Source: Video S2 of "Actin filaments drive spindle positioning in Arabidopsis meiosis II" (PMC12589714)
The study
The authors ask what sets the position of the spindles in Arabidopsis male meiocytes, which lack centrosomes and do not build a cell wall until the end of telophase II. They compare wild type (Col-0) with the jas mutant, in which the band of organelles that normally lies between the two meiosis II spindles is disrupted, using live imaging, actin staining and interference with actin polymerization.

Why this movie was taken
It is the wild-type reference, zoomed into one cell inside a living anther; no drug treatment is described. Green is TUB-GFP, a tubulin marker that reports microtubules, including spindles. Single panel, light-sheet microscopy of a dissected flower bud in agarose at 21°C; a single z-plane was selected from stacks covering the whole anther. The Methods give one stack every 45 s; the printed clock runs from 0 to 319 min over about 320 distinct frames, so about 1 min per frame. Scale bar 5 µm.

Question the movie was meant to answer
How does the tubulin signal change in a wild-type male meiocyte over time, and where do spindles lie relative to each other?

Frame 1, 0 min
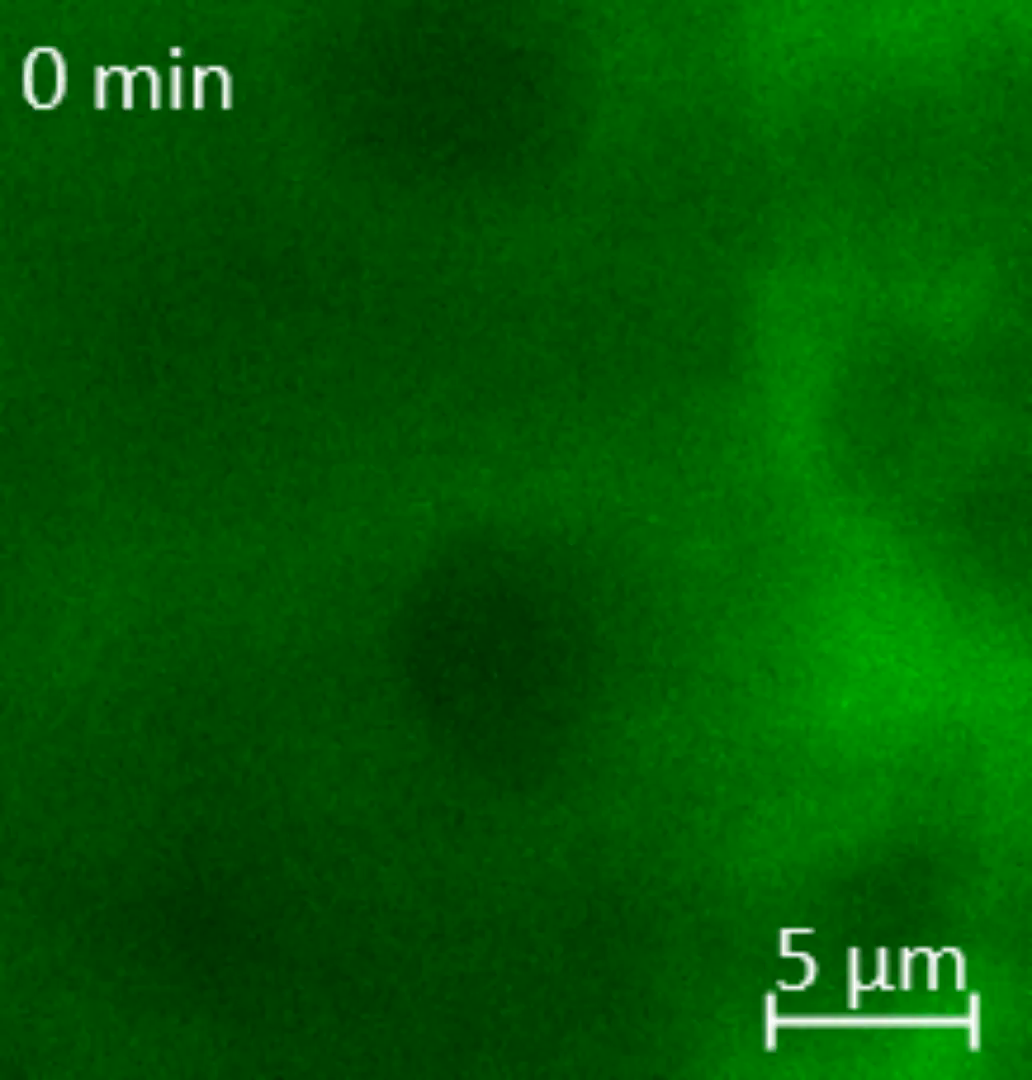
A male meiocyte inside a living Arabidopsis anther is being followed as it prepares to divide its chromosomes twice and, eventually, to produce four haploid spores. Tubulin, reported here by TUB-GFP, exchanges between soluble subunits and microtubules, and it builds the spindles that separate homologues in meiosis I and sister chromatids in meiosis II. Plant cells have no centrosomes, so microtubules nucleated around the nucleus and chromosomes must organise themselves into poles. In Arabidopsis no wall forms after meiosis I, and both second-division spindles share one cytoplasm, where an organelle band normally lies between them. That band is not labelled here; this wild-type cell provides the reference for where spindles form and how they orient when it is intact.

At the start, the cell has no recognisable spindle or phragmoplast. Tubulin signal is diffuse through the cytoplasm, without resolved fibres, and surrounds a round, tubulin-poor region roughly 4–5 µm across, probably the nucleus or part of it. This fits a cell still before spindle assembly, probably in prophase I, although blur in this single plane could hide fine microtubule arrays. The stronger signal along one side, interrupted by its own dark spaces, most likely belongs to the tapetum, the somatic layer that lines the chamber and nourishes the meiocytes; the boundary of the meiocyte itself cannot be traced confidently.

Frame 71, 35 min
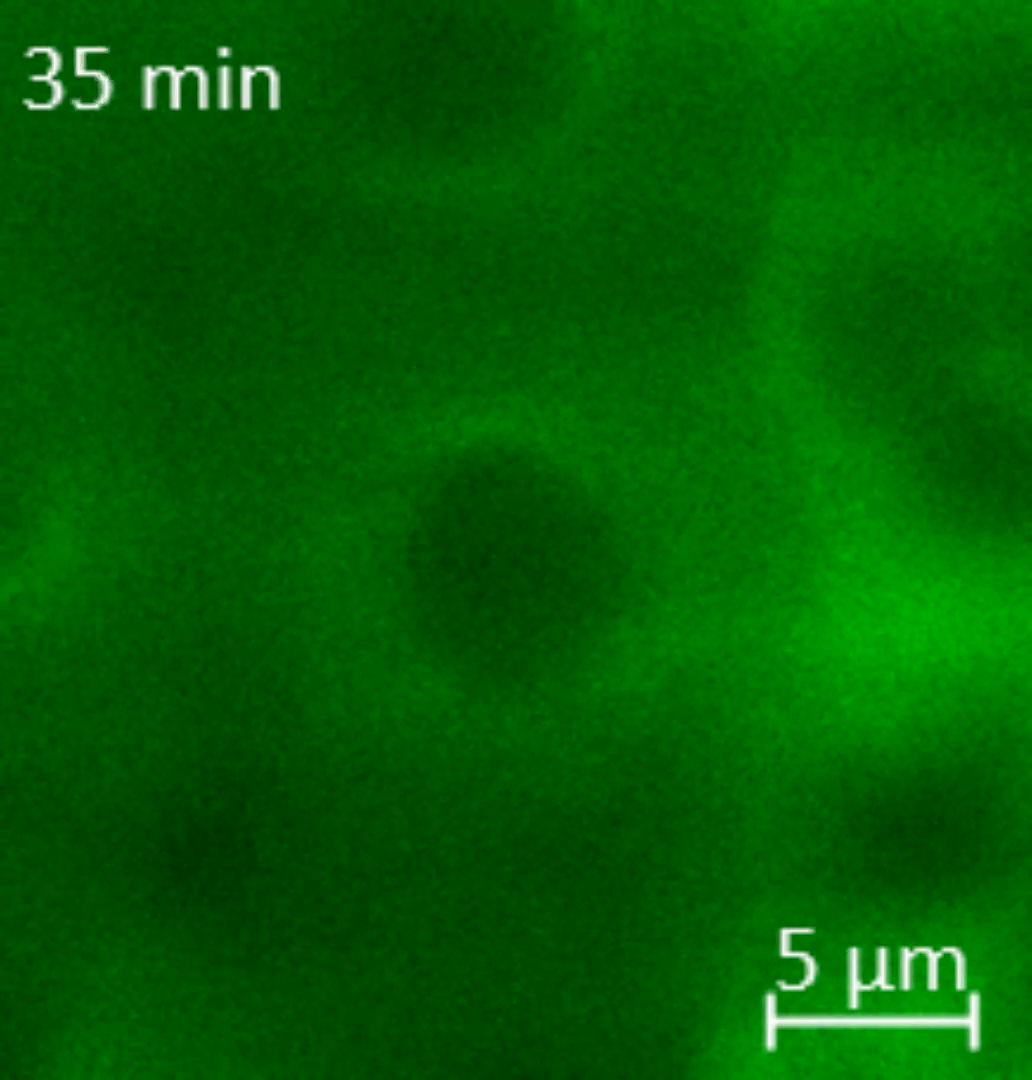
The meiocyte is beginning to gather tubulin around its nucleus, probably as it nears the end of prophase I. Up to about 24 min the tubulin-poor nucleus has a soft edge and an even surrounding haze. By 29 min a faint arc of TUB-GFP lies along one side, and at 35 min the signal follows more of the rim of a round nucleus about 5 µm across. The nuclear envelope probably still keeps tubulin out, since the interior stays dark.

In other live imaging of Arabidopsis male meiocytes, microtubules form a one-sided arc and then encircle the nucleus before envelope breakdown; this cell may be starting that sequence. Such an array would place microtubules where the chromosomes will need a spindle without centrosomes. A similar weak rim beside a neighbouring dark, round area would fit meiocytes progressing nearly in step. The rim is faint, so a small focus change could contribute to it. No spindle is visible yet.

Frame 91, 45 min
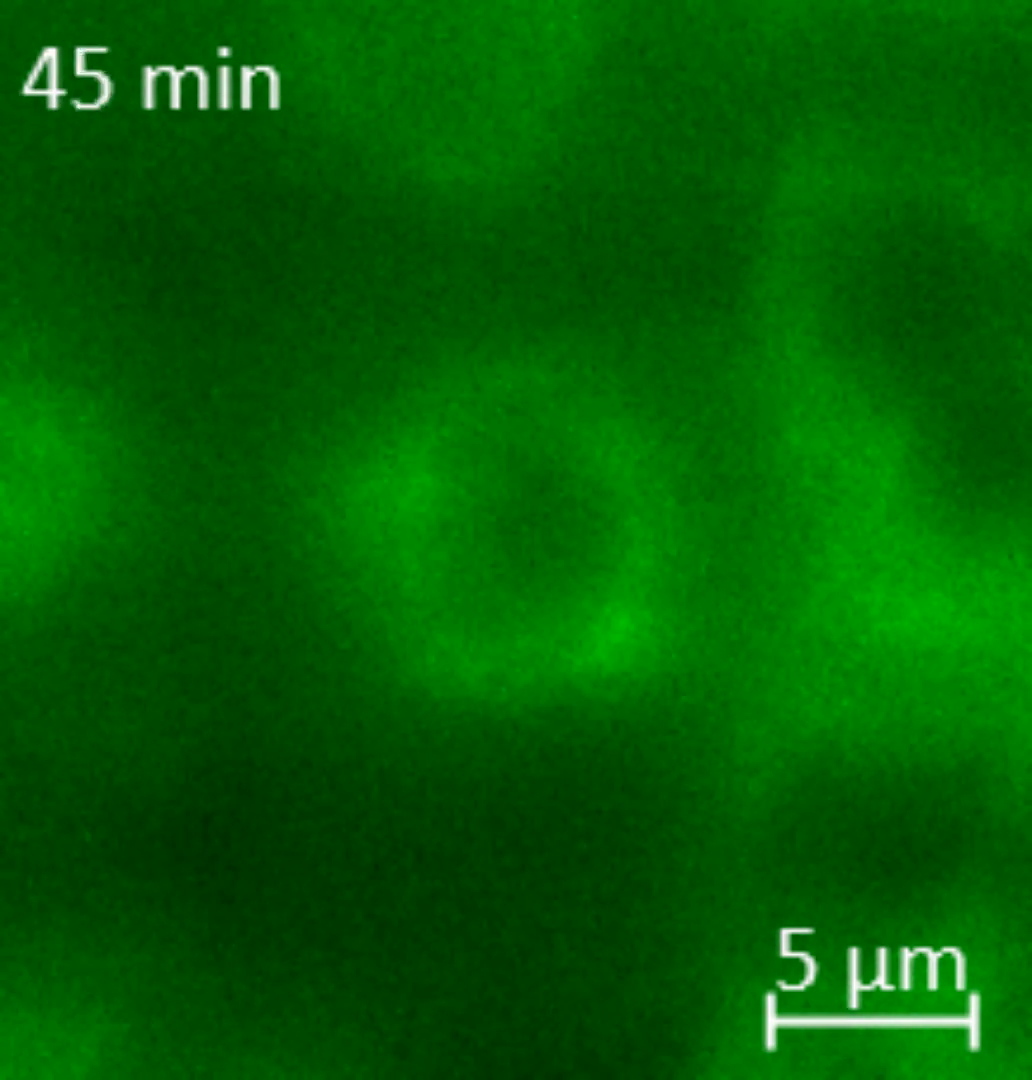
The meiocyte has most likely broken down its nuclear envelope and begun building the first-division spindle. Up to 42 min the nucleus still excludes tubulin and the surrounding rim strengthens only slightly. By 44 min TUB-GFP has entered the nuclear region, and by 45 min only a small, dimmer core remains inside a thick, uneven ring with two brighter patches on roughly opposite sides.

The dark interior is lost within about two minutes, as expected when the envelope stops excluding soluble tubulin. As the ring brightens, the outer cytoplasm darkens, suggesting that tubulin is being drawn from the cytoplasm into microtubules around the chromosomes. The patches may be early gathering points for microtubules, but no bipolar axis is established yet.

The dark area in one neighbouring meiocyte fills at the same time, and signal gathers in another, supporting near-synchronous progression. Such synchrony also makes a focus shift an unlikely sole explanation.

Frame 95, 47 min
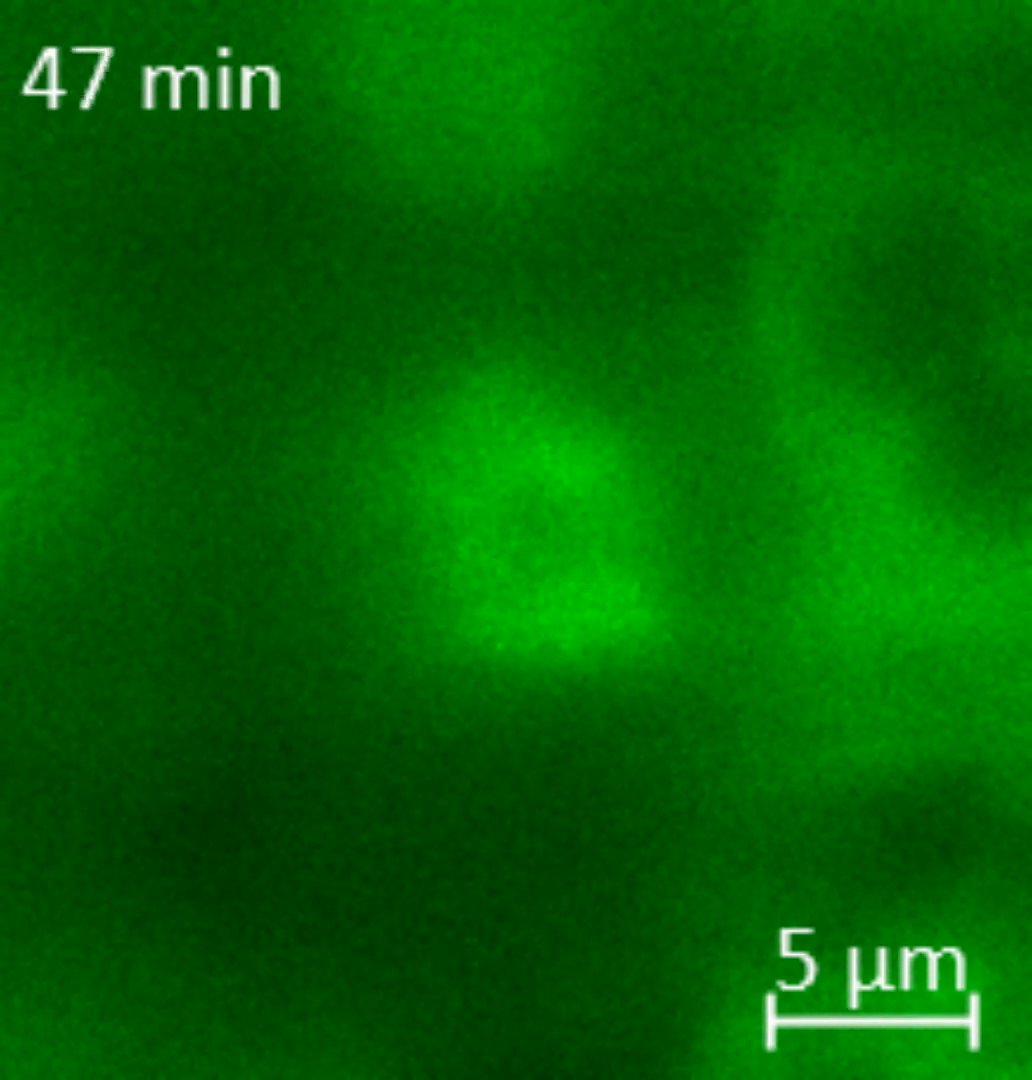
The meiocyte is drawing its perinuclear microtubules inward onto the chromosomes, turning a hollow cage into a compact early spindle mass. At 46 min the ring is thicker and slightly narrower. By 47 min it has shrunk from about 8 to 6–7 µm across, brightened, and almost filled its dim core. Inward collapse together with brightening suggests that microtubules are being bundled while more polymer forms in the former nuclear space, although blur from other planes could add to the filling. The remaining dim spot may be where condensed bivalents exclude tubulin.

Motors probably help: in Arabidopsis male meiosis, the kinesin-14 ATK1 is needed to gather microtubules into focused poles.

The two patches seen at 45 min do not both look like lasting pole precursors: one merges into the mass as the ring contracts, while the other broadens. TUB-GFP is now strongest at two ends of a different axis, but with no tapered poles the division axis is still unsettled.

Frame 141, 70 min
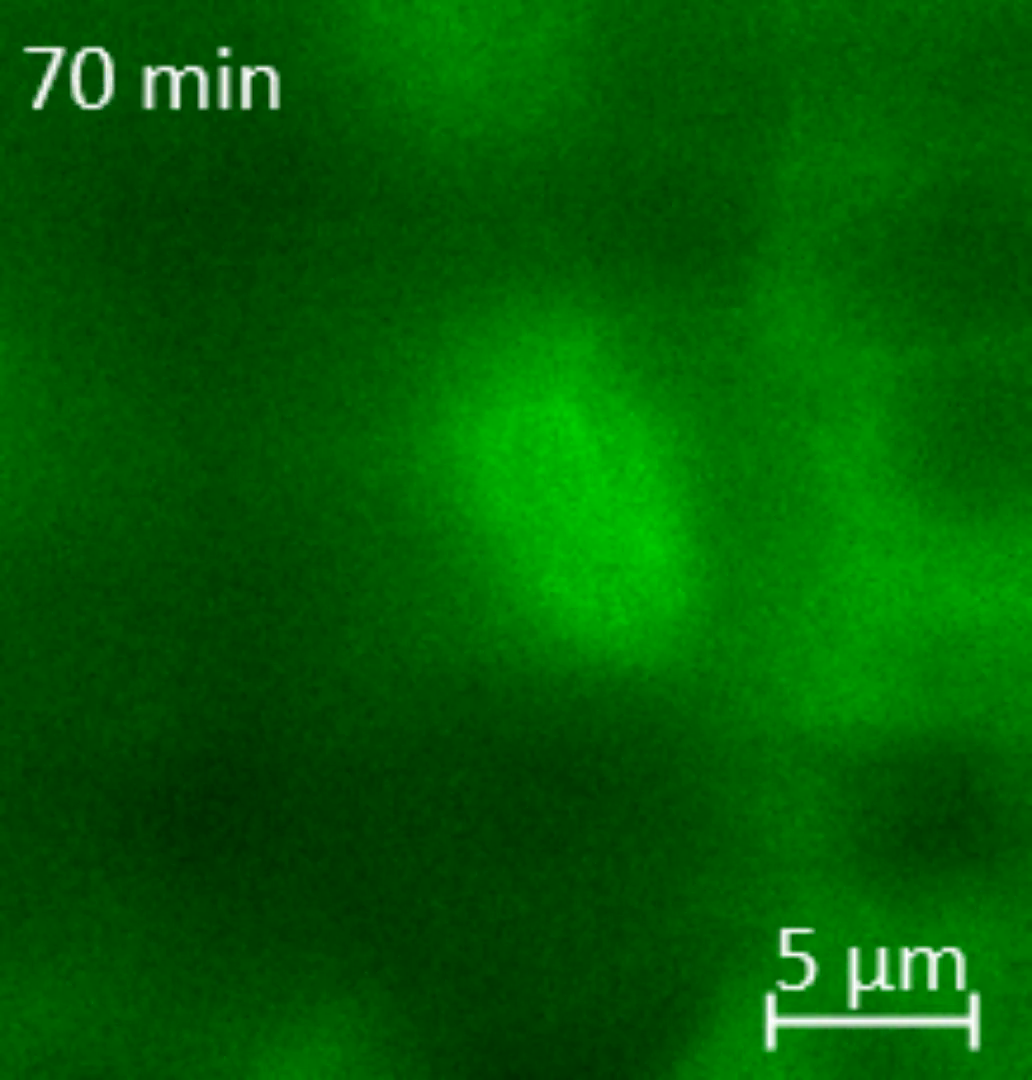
The meiocyte has turned its compact microtubule mass into what is probably the bipolar first-division spindle, but not in one smooth step. The dim core is gone by 48–51 min, when the mass is already an oval of about 7.5 by 5 µm. It then loosens to a rounder 8 by 6–6.5 µm at 56–61 min and elongates again from about 63 min, its axis turned by roughly 20° from that at 51 min. By 70 min it is about 8–9 µm long and 5–6 µm wide, with one clear long axis. An early axis that is lost and set again fits microtubules being sorted into antiparallel halves without centrosomes. Motors and crosslinkers probably do this sorting; a spindle rocking through the plane would look similar.

Tubulin concentrates near one end at 54, 58 and 66 min, suggesting that one pole is focusing, but the spot is unsteady and both ends remain blunt. The spindle is dimmer at 58–62 min, then brighter and sharper-edged at 70 min; tighter bundling could explain this, as could the spindle tilting into the plane.

TUB-GFP remains continuous along the spindle, with no sign of separation into two halves. The cell is therefore probably in prometaphase or metaphase I, aligning its bivalents, although unlabelled chromosomes leave this unconfirmed.

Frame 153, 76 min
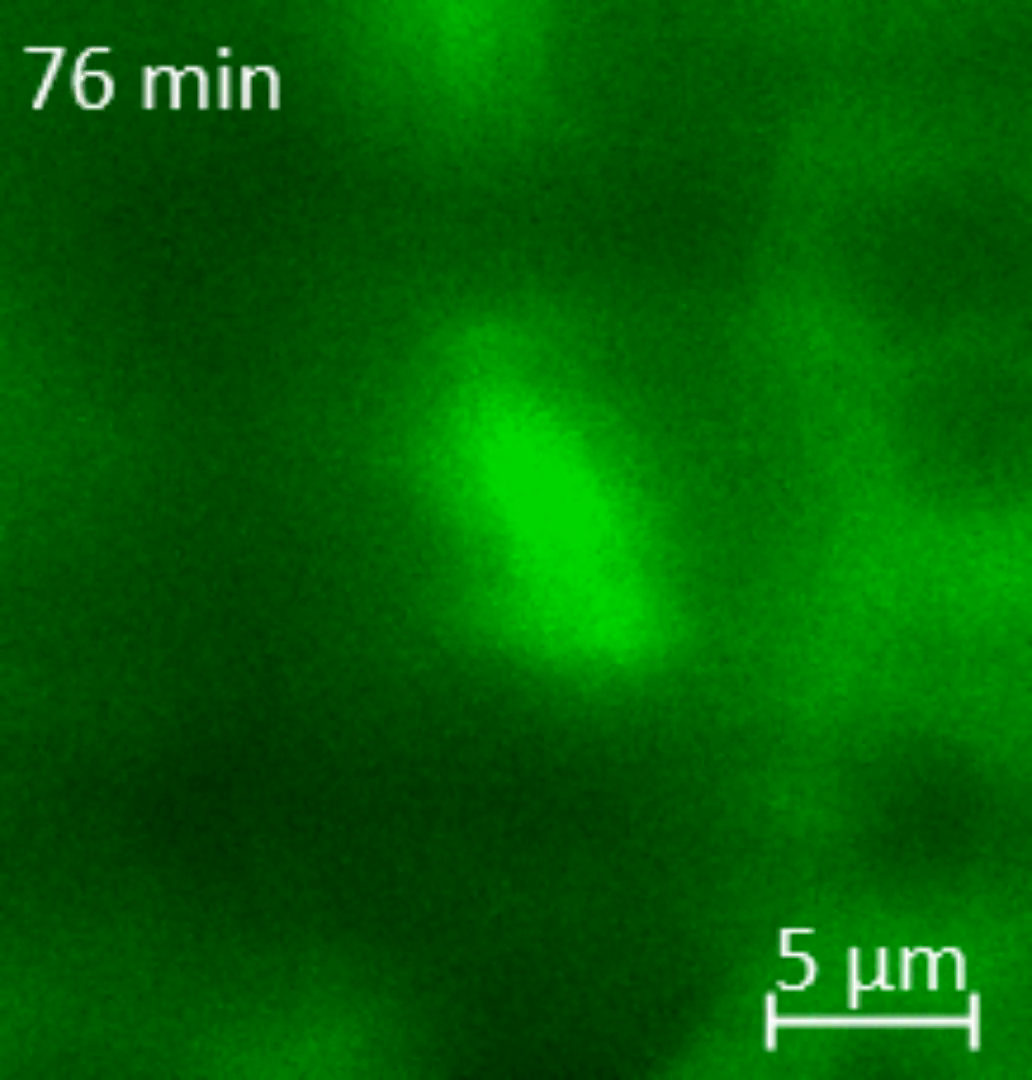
The meiocyte is compacting its first-division spindle into a slender bundle, probably at the metaphase I to anaphase I transition. At 71–72 min the spindle is briefly rounder and about 6–7 µm wide, so the elongated shape at 70 min was not yet stable. From 73 min one end tapers, and by 74–76 min the spindle narrows to about 4 µm while its length reaches only about 10 µm, close to the 70 min axis.

TUB-GFP also shifts toward the middle: by 76 min the brightest signal is a central rod and one tip is dim. Interpolar microtubules bundling in the midzone as kinetochore fibres shorten would produce this, consistent with early anaphase I. Metaphase tightening or a rotation of the spindle in the plane could look similar, and unlabelled chromosomes leave separation unproven.

Signal in a neighbouring meiocyte narrows and brightens over the same minutes, which supports a near-synchronous transition.

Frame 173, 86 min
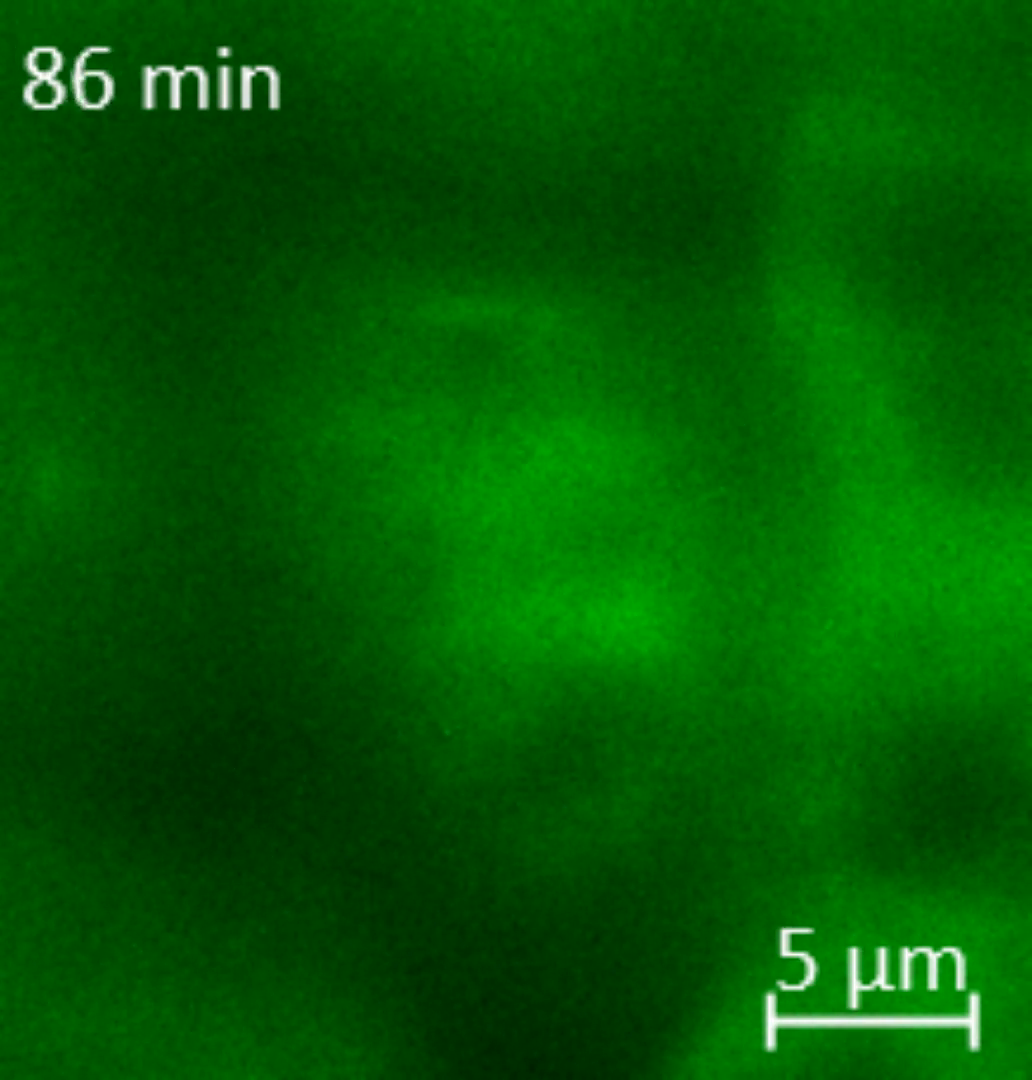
The meiocyte has probably completed anaphase I and is dismantling its first spindle as it enters telophase I. Between 76 and 80 min the central rod shortens and divides into two bright lobes, as expected when interzonal microtubules reorganise into two opposed, phragmoplast-like halves. Beyond each lobe lies a dim gap with faint TUB-GFP streaks on its far side. The gaps are probably the separated chromosome sets excluding tubulin, with new microtubules around their polar faces. At 86 min they lie about 10 µm apart, which strengthens the anaphase reading at 76 min and weakens metaphase tightening.

The lobes stay bright until 82 min, then fade within about four minutes to two weak bands in a broader haze. Net depolymerisation, with tubulin returning to the cytoplasm or to the nuclear arrays, would explain this. A neighbouring meiocyte dims too, while the surrounding tissue holds its signal, so bleaching is unlikely. No dividing wall can be judged here; in Arabidopsis, none is built at this stage and organelles gather between the nuclei instead.

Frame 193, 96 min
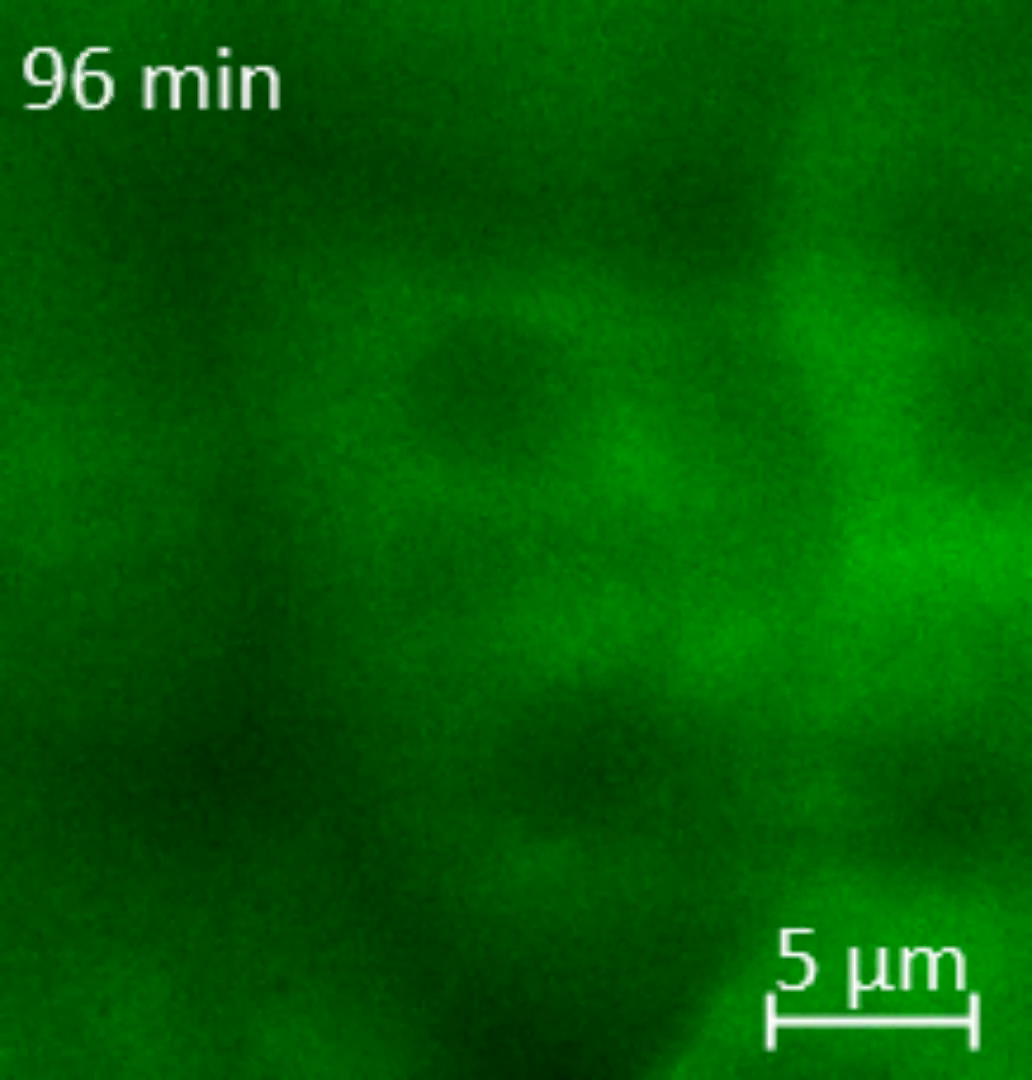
The meiocyte has probably rebuilt an envelope around each chromosome set, leaving two interkinesis nuclei in one undivided cytoplasm. The two tubulin-poor gaps, narrow and ill-defined at 86 min, widen and round up until 92 min, and by 96 min they are dark discs about 4 µm across, with centres 9–10 µm apart. Sealed envelopes would exclude soluble tubulin, while nuclear import and chromatin loosening probably swell the nuclei. This supports the earlier reading of the gaps as separated chromosome sets. Both enlarge together, so a focus change is an unlikely sole cause.

The remaining interzonal arrays disassemble more slowly than the drop before 86 min. The stronger band next to one nucleus persists to 91 min, then breaks into weak patches by 94–96 min. TUB-GFP on the polar faces also persists until about 91 min and then fades, leaving faint, uneven signal around both nuclei. Tubulin is probably returning to the soluble pool, available for the second-division spindles. No spindle is visible yet.

